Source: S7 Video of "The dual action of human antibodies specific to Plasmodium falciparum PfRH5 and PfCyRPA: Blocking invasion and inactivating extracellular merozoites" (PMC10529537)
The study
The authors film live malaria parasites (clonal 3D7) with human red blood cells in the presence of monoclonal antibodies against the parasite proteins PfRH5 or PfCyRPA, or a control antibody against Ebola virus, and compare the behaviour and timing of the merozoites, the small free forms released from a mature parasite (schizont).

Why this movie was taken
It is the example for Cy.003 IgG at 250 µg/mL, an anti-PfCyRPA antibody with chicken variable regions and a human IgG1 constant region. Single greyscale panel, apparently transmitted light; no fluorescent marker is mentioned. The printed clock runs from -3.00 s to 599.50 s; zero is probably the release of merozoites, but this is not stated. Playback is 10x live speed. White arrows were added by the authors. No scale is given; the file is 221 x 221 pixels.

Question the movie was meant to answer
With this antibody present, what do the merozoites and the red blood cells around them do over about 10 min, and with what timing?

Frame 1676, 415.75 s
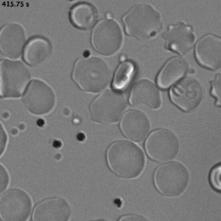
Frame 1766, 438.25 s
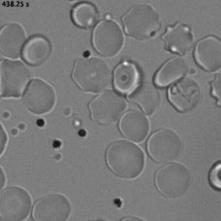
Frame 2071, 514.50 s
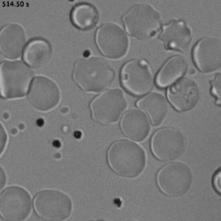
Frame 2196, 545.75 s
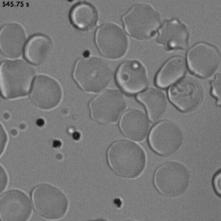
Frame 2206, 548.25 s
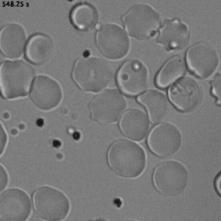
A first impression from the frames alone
A probably entered merozoite reappears at the rim of its host after more than five minutes and stays stuck there. Seen: the bead fades into this cell at about 70-82 s and leaves a dark spot. The spot gives way to a crescent and then a bright bead at the margin at about 412-417 s. The bead stays to 599.5 s and works round the rim. Basis in the study: the authors' S12 close-up labels this cell as showing regression. Inference: the vacuole may never have sealed, or a residual junction may still tether the parasite. A long internal dwell followed by exit without release is unusual and bears on what PfCyRPA does beyond initial entry. Rotation of the sphere remains an alternative.

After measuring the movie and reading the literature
Entered parasite reappears bright, exit not proven
In one red blood cell, a malaria parasite that had entered changed from a dark spot to a bright bead about five and a half minutes later, as the rounded cell turned; the authors already label this as the parasite backing out, but the film cannot show that it crossed the cell membrane.

The test that matters cannot be run: a single transmitted-light plane does not show whether this parasite crossed the red cell membrane. What follows rests on one event in one cell.

The observation is real. In S7 a merozoite reaches the arrowed red cell at 32-35 s, fades at about 72-82 s and becomes a dark spot. The cell later spikes and rounds up. At 412-415 s a bright crescent appears beside the dark spot, and by 417 s it is a compact bead. The dwell is about 335 s. S12 shows the same event, on a clock about 20 s behind, and follows the bead to 825 s.

It is not new. The S12 caption says the merozoite regresses, and its black arrow follows this bead. The paper counts such cases in 19% of invasions under this antibody and none under control, and plots them. Late ejection several minutes after entry is also reported in cholesterol-depleted red cells.

Two findings qualify the label. First, the bead probably keeps its place on a turning host rather than moving round the rim. Other features turned with it (r=0.92, overlapping windows). Stricter repeats were mixed: three of six sectors agreed, including the far-side rim notch (r=0.85), and three did not. The angle between notch and parasite was 162-174 degrees before the switch and 166-210 degrees afterwards when the notch was strong; it was erratic when the notch was weak. Second, the bead appears while the host turns: a landmark sector had moved 16 degrees by 390 s and 42 degrees by 402 s, S12 clock. The bead was not seen outside the outline or released.

Brightness is not proof of exit. A free bead beside the cell went faint and bright again, and internal parasites under control antibody developed bright and dark pairs near the margin. In favour of a real shift, the bead stays bright for about 420 s through large in-plane turns, and an invaded cell in S5 showed a dark spot then a ring, with no such bead in the sampled frames.

I put real but incomplete regression at about 50% and out-of-plane roll of an unmoved parasite at about 33%. An unsealed vacuole, a residual junction and a further role for PfCyRPA are untested. None of four independent movies gave a clear second case, and S3, which the authors cite for regression, could not be resolved.

The captions differ: S7 calls the event a successful invasion, S12 a regression, and the text's 'short time' is here about five and a half minutes.

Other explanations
1. Out-of-plane roll of the rounded host changes the depth or refraction of a parasite that stays inside, or was always in a pocket (about 33%). For: the turn starts about 381 s S12, before the bead at 396-402 s; a free bead nearby goes bright-faint-bright at 381-405 s S7. Against: bright for about 420 s through later in-plane turns. Tilt cannot be measured.
2. Early ring change inside the host (about 13%). For: under control antibody, internal parasites in S11 show bright/dark pairs near the margin at 145-235 s with no exit. Against: weaker and irregular there; in S5 the ring looks different.
3. Another merozoite landing (about 3%). Against: the neighbouring bead stays separately visible, and the dark spot is lost where the bead appears.
4. Display or frame artefact (below 1%): same in both exports.

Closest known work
PMC10529537 (source, opened): the same event, labelled regression, with the class counted and plotted.
PMC8206130 (opened at passages), nearest independent paper: in cholesterol-depleted red cells merozoites were 'ejected several minutes after the parasite had become fully internalized', n=4 in six experiments, in 3D. Same: late loss after minutes inside. Differs: cholesterol depletion, not antibody; ejection, not a bead that keeps its place.
PMC7723409 (opened at passages): SUB2-null; host lysis often within about 14 min, sometimes with merozoite ejection. This host shows no evident lysis in the frames sampled.
PMC4344246 (searched for these words: no match). PMC9712106 (opened at passages: none describes exit after entry).
Left as new: descriptive timing and host turning in one already labelled event.

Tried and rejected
'Works round the rim' as independent movement: disfavoured, since the bead turns with the host in the first test and in 3 of 6 stricter variants, including the far-side notch; inner >90 deg and rim >35 and >60 deg did not support it.
Bulge of the rim at the bead: offsets -2 to +6.5 px, confounded by neighbours, not used.
S12 as a repeat: rejected, same event.
Dark-to-bright contrast as proof of exit: rejected.
S3 at finer sampling for a second regression: inconclusive among crowded spiky cells.
S5 as comparator: 24 sampled frames only, different antibody, and its host never becomes the same smooth sphere.

